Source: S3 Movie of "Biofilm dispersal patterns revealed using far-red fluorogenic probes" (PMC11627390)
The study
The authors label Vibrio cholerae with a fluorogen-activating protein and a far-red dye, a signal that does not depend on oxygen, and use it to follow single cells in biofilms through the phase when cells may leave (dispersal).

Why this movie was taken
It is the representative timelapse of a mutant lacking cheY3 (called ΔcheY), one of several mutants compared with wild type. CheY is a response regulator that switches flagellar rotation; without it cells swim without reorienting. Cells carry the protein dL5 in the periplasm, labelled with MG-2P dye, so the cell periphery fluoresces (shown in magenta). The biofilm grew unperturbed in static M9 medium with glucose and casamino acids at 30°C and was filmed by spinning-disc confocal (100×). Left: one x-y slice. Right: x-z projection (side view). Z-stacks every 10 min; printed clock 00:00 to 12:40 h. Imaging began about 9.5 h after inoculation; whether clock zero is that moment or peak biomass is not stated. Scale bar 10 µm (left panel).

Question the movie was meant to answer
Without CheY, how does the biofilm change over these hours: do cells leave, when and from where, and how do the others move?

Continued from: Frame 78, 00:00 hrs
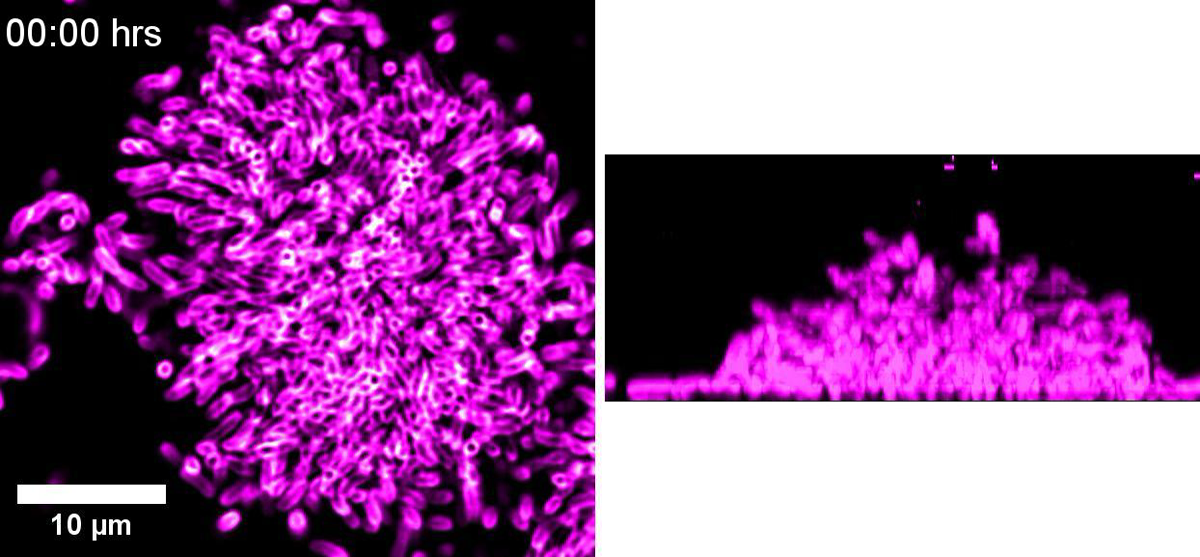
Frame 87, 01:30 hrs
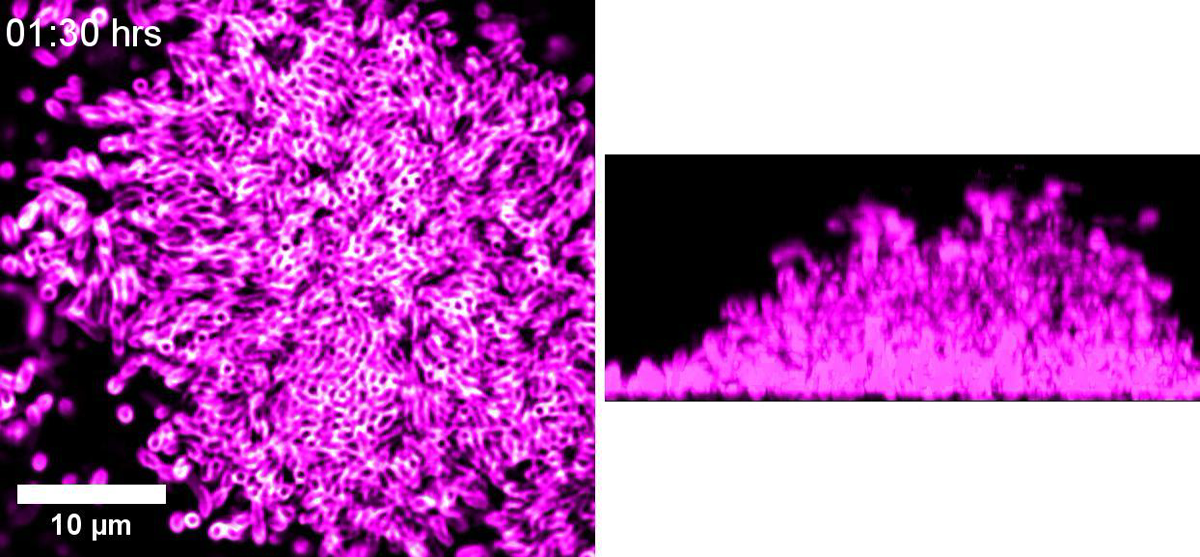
The replayed opening shows a colony still gaining cells faster than it loses them, with the gain spread through the whole dome. The base widens steadily, meeting the satellite cluster by about 00:50 to 01:00, while the shoulders keep filling until 01:30. Dark gaps between the long rods close progressively, and dL5 outlines come to look smaller and more crowded, as expected if division proceeds inside matrix that still holds daughters together.

The crest grows by raising loosely attached clumps. One clump stands apart above a shoulder from 00:10, enlarges over the next half hour, rises with the dome while drifting sideways by only about a micrometre, and is joined from below by about 01:00; at 01:30 it is no longer distinct. A body floating free would have drifted away, so thin matrix probably tethered it. Its apparent enlargement is partly uncertain, because labelling looks coarse in the highest planes.

The fluid beside the dome stays almost free of cells in this interval. The specks above the crest are smaller than a cell and are probably noise, so no steady traffic of swimmers is seen while the colony grows.

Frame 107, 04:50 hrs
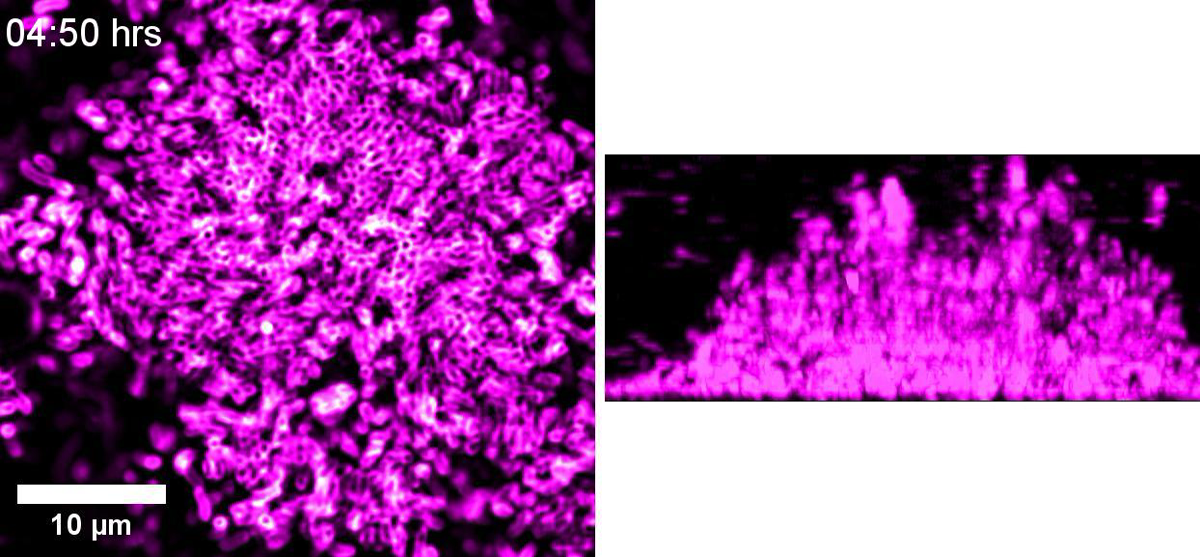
The colony passes from growth to loss by losing the links between groups of cells before it loses the groups themselves. Until about 02:20 cells still divide faster than they leave, and their dL5 outlines shorten, which fits division outpacing elongation as nutrients fall. The outermost cells begin to thin by 02:50, and from 03:10 to 03:40 the rim breaks into clusters separated by dark gaps, yet neighbouring rods inside them often stay side by side, so digestion of matrix and adhesins is probably uneven.

One overhanging clump on the upper flank shows this best: it stretches outward until about 03:20, its bridge to the dome thins by 03:40 and is gone by 04:20, and the clump then shrinks nearly in place. Remaining thread-like matrix probably held it, so tethering does fit this clump.

An intensely labelled body, perhaps a dead cell, appears in the core by 02:40 and shifts by only about a micrometre by 04:50. The core therefore stays anchored, although a dark slit deepening inside the dome suggests interior loosening also starts in this interval.

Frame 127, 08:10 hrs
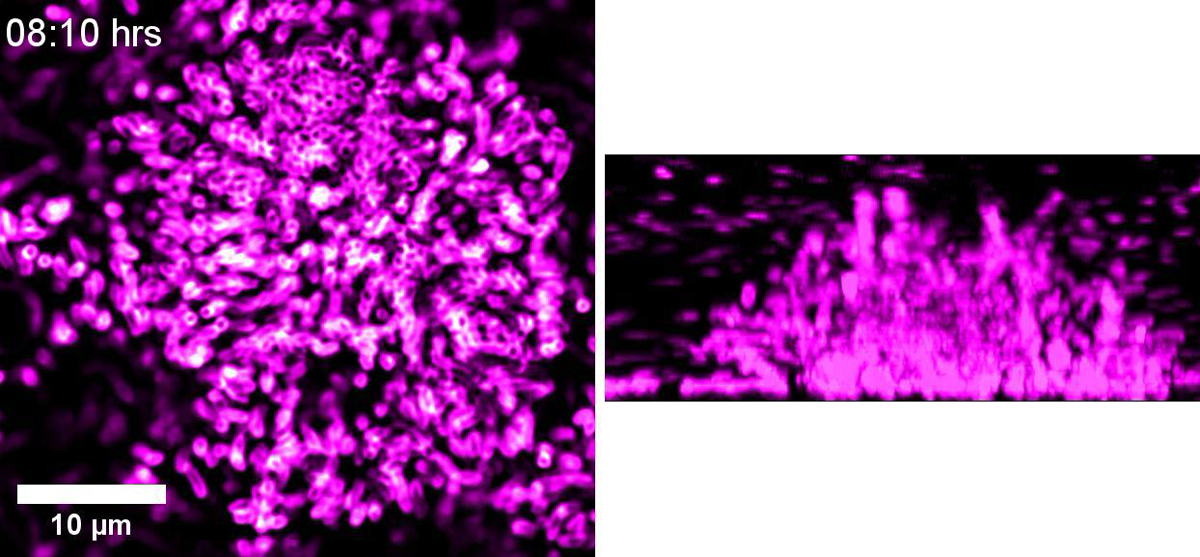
Dispersal keeps opening the interior until about 06:30, then nearly stalls. The clump cut off earlier is no longer recognizable by 05:20, so losing its bridge preceded losing its cells. Between 05:20 and 06:30 crowded, small outlines on the inner flank give way to separate, aligned rods; cells leave no faster here than in the hour before, so what changes is mainly how open and ordered the interior looks. Losing neighbours probably lets upright cells tip over and show their full length, an alternative to selective departure of small cells. The intensely labelled core body also leaves the slice by 06:00, and one pillar loses its tip by 06:30.

Afterwards the same rod files, rim chain and tight end-on island mostly persist. An intense body at mid-height in the side view barely moves throughout, so part of the interior stays anchored while cells around it thin out. Residual matrix probably holds this scaffold, though wedged ΔcheY cells remain possible.

Gaps open and refill in the surface layer at the dome's foot, so cells there come and go, and no lasting loss from the base is shown.

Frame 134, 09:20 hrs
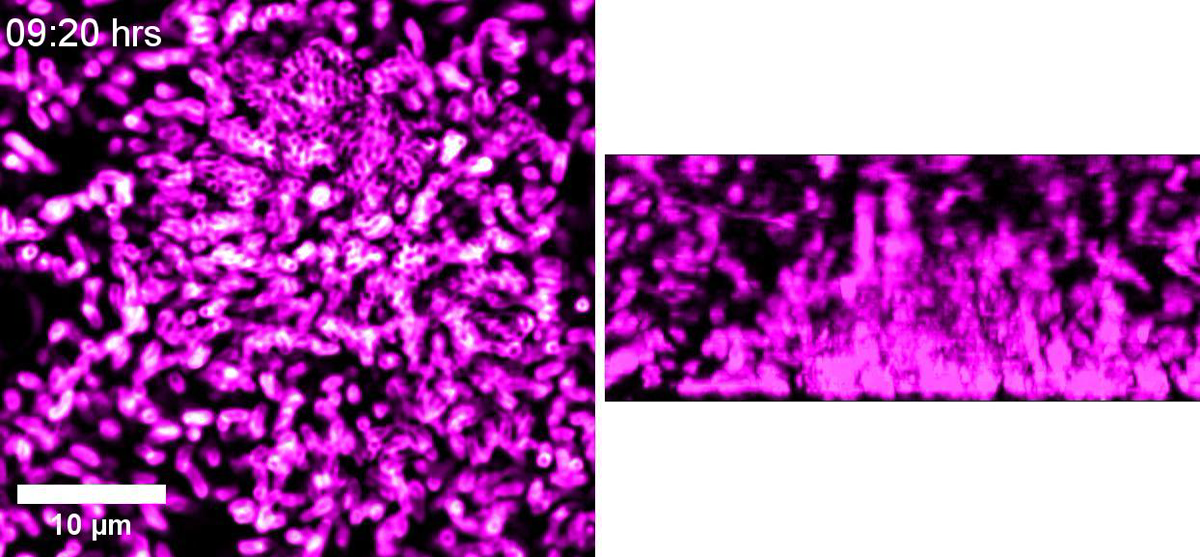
The retained scaffold holds while free cells continually exchange around it, and the later crowd looks like an arrival rather than a build-up of local escapees. Streaks in the fluid fluctuate but do not rise progressively through 09:10; on one side of the dome they even thin out at 09:00 and 09:10. Then, by 09:20, outlined rods fill the fluid around a colony whose core rings, rim chain and twin pillars have barely moved. The only clear loss is the other shoulder's pillar tip, gone by 08:30. In the wild-type movie the fluid likewise clears of streaks just before a similar crowd appears, as expected if swimmers throughout the well stop and then sink or drift in, though the movies do not show the cause.

The rim chain also gains visitors before the crowd comes. From 08:50, bright cells appear at one end and change shape or place every ten minutes, while the chain itself stays fixed. Free cells probably stick there briefly on residual matrix or adhesins.

The round, cell-free pocket beside this chain is bordered by newcomers as soon as they arrive. The faint curved outline along its edge is as old as the movie, so the pocket is probably an unlabelled body that cells cannot enter; leftover gel is a weaker explanation.

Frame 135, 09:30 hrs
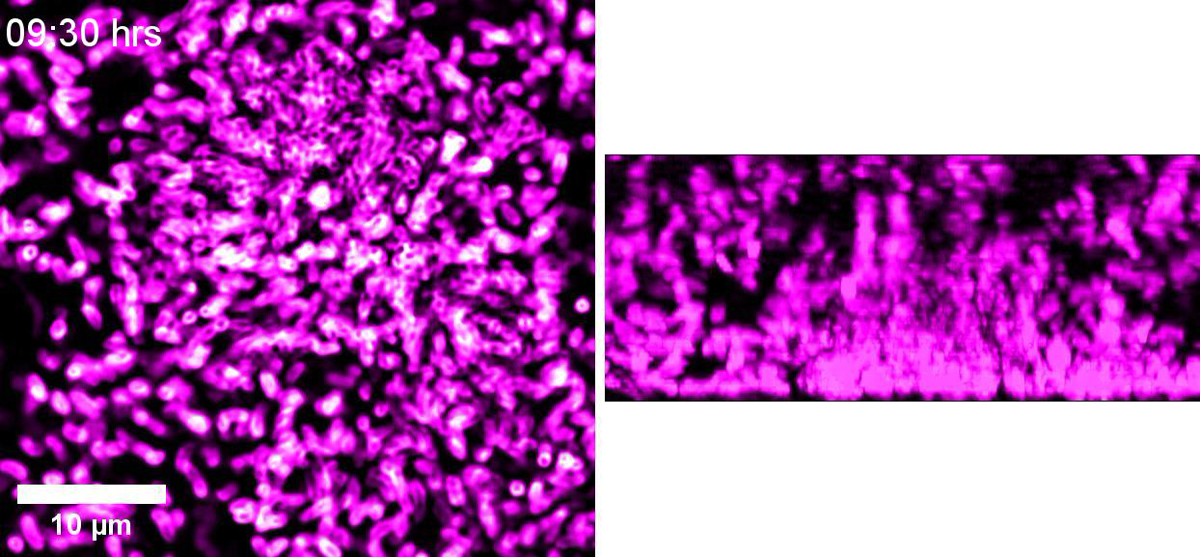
The ΔcheY colony stays anchored for another ten minutes, while the free cells around it almost completely exchange places. In the slice, the lone end-on rim cell, the rods beside it and several bright core cells keep their positions. The twin pillars also stay. On the outer flank, a small body above the surface layer and the cluster at the dome's foot hold still too, although nearly every cell farther out has moved. The stationary zone therefore extends slightly beyond the dense dome, probably because residual matrix or adhesins hold these cells, though local shelter from flow is possible.

Outside it, discrete bodies replace the horizontal streaks, so fewer cells are crossing the fluid fast enough to blur during the scan. More cells also lie near the outer surface.

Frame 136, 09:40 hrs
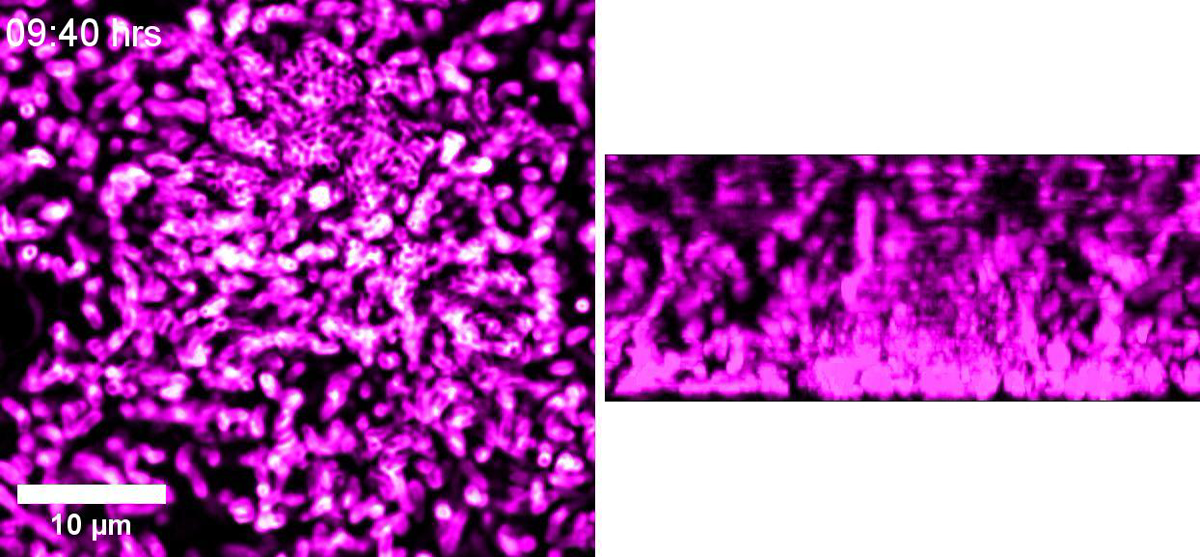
The retained ΔcheY scaffold holds for another ten minutes but loses one upper projection: the upper part of one twin pillar disappears, while its lower half and its partner stay. The core's bright cells, the tight end-on island and the rim cluster with its lone end-on cell barely move, so this is loss of a weakly joined top, not general loosening. Residual matrix probably thinned there until the cells detached or swam off; collision with free cells or a tilt into the dome would look similar.

The anchored zone extends outward in two places. The small body above the surface layer on the outer flank stays, and a pair of end-on cells at the opposite rim keeps its place while neighbours exchange. Partial attachment fits this better than a uniformly still fluid, because horizontal smears higher up show cells still moving.

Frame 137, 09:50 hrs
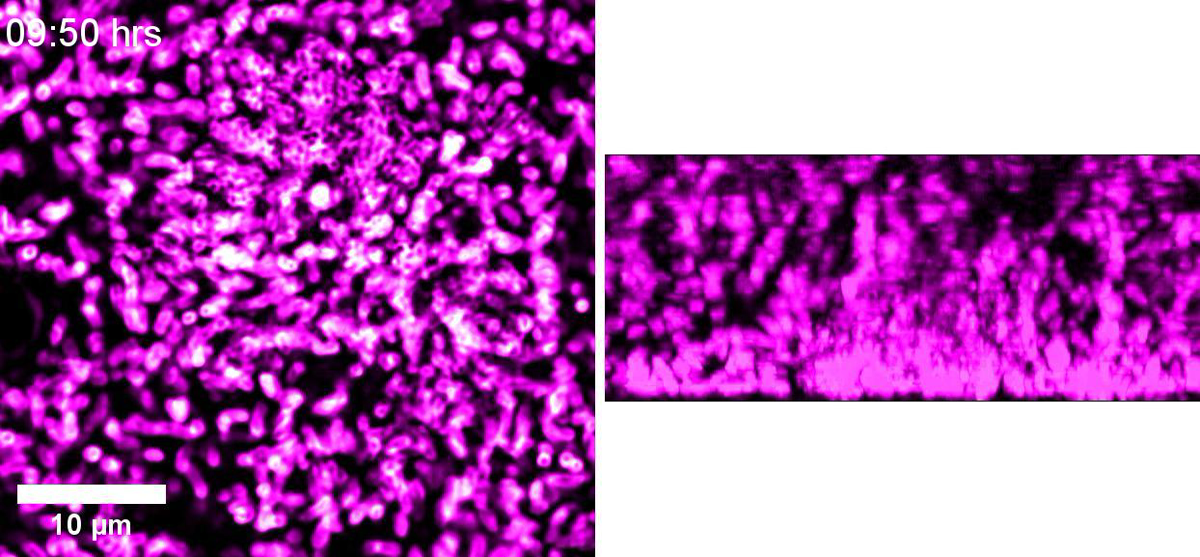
The retained ΔcheY cells stay anchored one by one, not just as a mass, while free cells keep exchanging around them. At the rim, a neighbourhood of rods keeps its positions and mostly its orientations, including an oval cell with open space beside it. The lone end-on cell also stays, although fluid surrounds it and a small visitor now sits alongside. Its dL5 ring closes to a spot, probably a slight tilt or focus shift. Cells this isolated cannot be wedged by neighbours, so attachment by residual matrix, adhesins or a pole fits better, although gel alone could still trap them.

The small body above the outer surface layer holds too, while the mound near it disappears. Higher up, discrete bodies replace many smears but lean in different directions, which argues against one uniform current; individual drifting or slow swimming is more likely. Streaks persist above the dome. The core shows no clear escape, and the remaining pillar stands.

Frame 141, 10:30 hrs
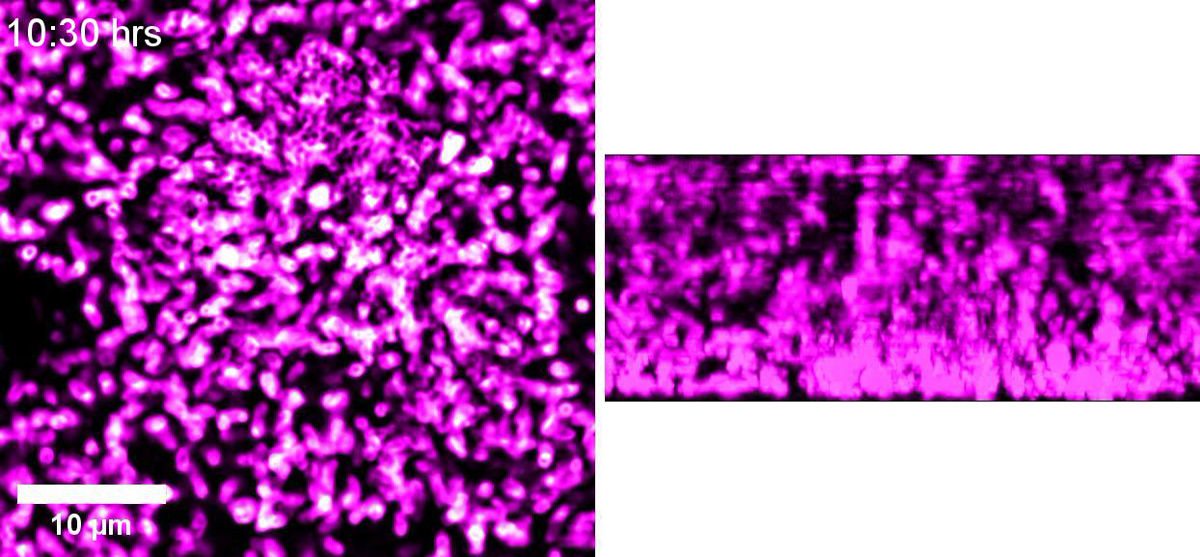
The resident ΔcheY cells hold for 40 minutes inside a crowd that never stops exchanging, so residual attachment outlasts many encounters with free cells. The lone end-on rim cell and a tilted rod nearby keep their places, while the visitor beside the lone cell is gone by 10:00. Contact with an anchored cell is thus not enough to retain a newcomer.

Free cells also gather briefly: rounded outlines cluster on the outer flank by 10:10, a broader mound stands on the surface layer at 10:20, and by 10:30 it has partly dispersed. Weak adhesion or chance crowding fits better than new biofilm growth. Streaks crowd the upper fluid at 10:20 while the pillar stays traceable, so cells there are probably moving fast past a fixed structure.

The cell-poor wedge along the outer slope still holds its small stationary body. Invisible gel probably suspends that body and keeps others out, although a thin, unresolved attachment or sheltered fluid remains possible. The core shows no clear escape.

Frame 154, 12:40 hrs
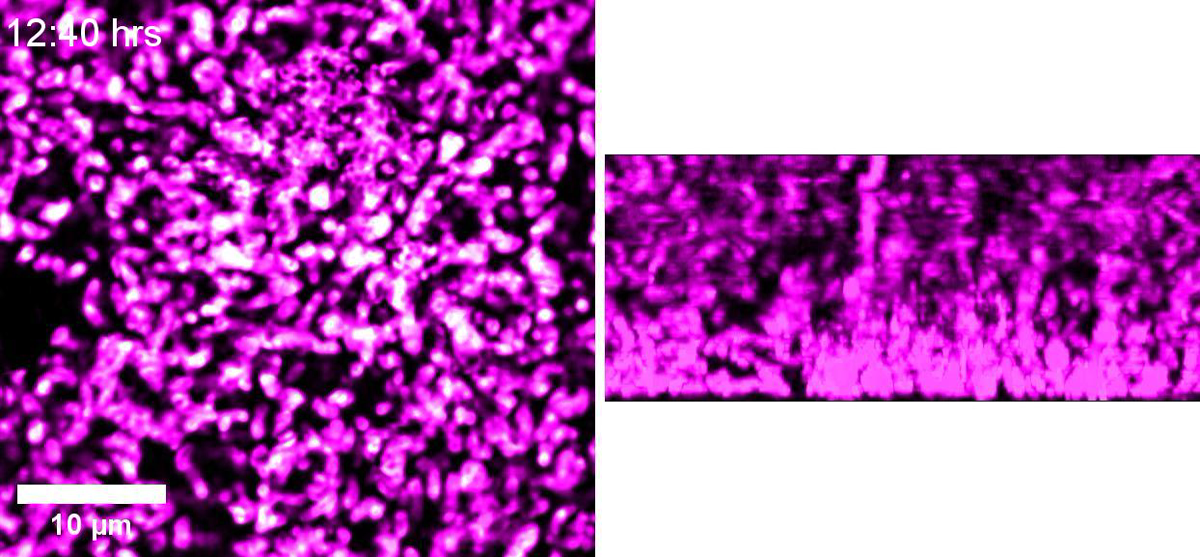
The retained ΔcheY cells have become a nearly static remnant that neither disperses nor visibly grows. The lone end-on rim cell and the short chain beside it keep roughly the same members and spacing for 130 minutes, with no clear elongation or division, so these cells are probably starved as well as anchored. The intensely labelled core bodies move by no more than a few tenths of a micrometre, and the small body on the outer slope also holds. The tight islands of small cells persist but coarsen slightly at their edges; slow loosening or blur from passing cells could cause this. The cells left in the wild-type colony at this stage are equally still, so stillness is a property of any remnant and not of losing CheY3.

Free cells still turn over. Streaks strengthen and fade above the dome, and a mound on the outer surface layer at 11:30 has broken up by 12:00. Visitors reach the lower margin of the round pocket beside the rim but never enter it. The pocket has kept its place since before dispersal, which fits a solid, unlabelled body better than leftover gel.

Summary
*Vibrio cholerae* builds a biofilm by dividing inside secreted matrix; in other work, starvation and quorum sensing later lower cyclic-di-GMP and weaken the matrix and adhesins. At 00:00 this ΔcheY colony is a packed dome with splayed rods at its rim. It grows until about 02:20, its crest having reached the top of the imaged volume by about 02:00, while dL5 outlines become shorter and more crowded. Loss then overtakes growth, first at the outer edge and plainly by 03:10 to 03:40: the rim and upper slopes fray and an overhanging clump loses its bridge to the dome. Loss continues at a roughly steady pace until about 06:30, opening the interior into separate rod files, then nearly stalls. About 70% of the fullest slice area is still filled at 08:10, as tight islands, rim cells and pillars. By 09:20 a crowd of free cells surrounds this remnant and keeps exchanging until 12:40. The colony loses the upper part of one twin pillar by 09:40, but many of its core and rim cells stay put.

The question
The movie answers partly. Cells do leave without CheY, from the rim and upper slopes from about 02:50 and from the interior until about 06:30. The outer third of the slice falls to about half of its filled area and the inner third to about three quarters; in the wild-type movie of the same series they fall to about a quarter and a half by 08:10. One colony of each, at unknown comparable heights, is weak evidence, but it agrees with an earlier screen in which about a fifth of ΔcheY3 biomass remained at 16 h, and in which blocking swimming was as harmful as losing turns (PMC7768729). Retained cells barely move, but so do those left in the wild type. Fixed, isolated rim cells favour attachment over failed reorientation, yet stillness at ten-minute sampling cannot decide between matrix binding and cells pressed into a mesh. Streaks suggest fast swimming from about 02:10. Late escape is masked by the crowd, and the volume and field are cropped.

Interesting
1. Free cells crowd the field between 09:10 and 09:20, without matching local loss. Similar crowds appear around the wild type (09:40), ΔrbmB (09:30), ΔlapG (10:50) and ΔrbmA (by about 11:10), so the cause is shared and not CheY loss or a local raft. Swimmers throughout the well probably stop and sink or drift in; stirring is an alternative. Wide-field, second-scale imaging with a non-motile mutant, tracer beads and an energy reporter would separate these.

2. A wedge on the outer slope stays cell-poor while cells crowd around it. Leftover gel may exclude them; I am moderately sure, since shelter from flow or a body outside focus could contribute. A round pocket beside the rim looks similar but was dark and edged by a labelled outline at 00:00, so it is probably an unlabelled body. Matrix staining, bright-field images and beads of several sizes would test both.

3. Tight islands of small, often end-on cells persist beside loosened regions of larger-looking rods. Matrix digestion may be uneven, or some lineages may hold on more strongly. The patchiness is clear, but the size difference is less sure because tilt changes outlines. Lineage tracking with 3D segmentation, RbmA and Bap1 staining, and a cyclic-di-GMP reporter would distinguish these.

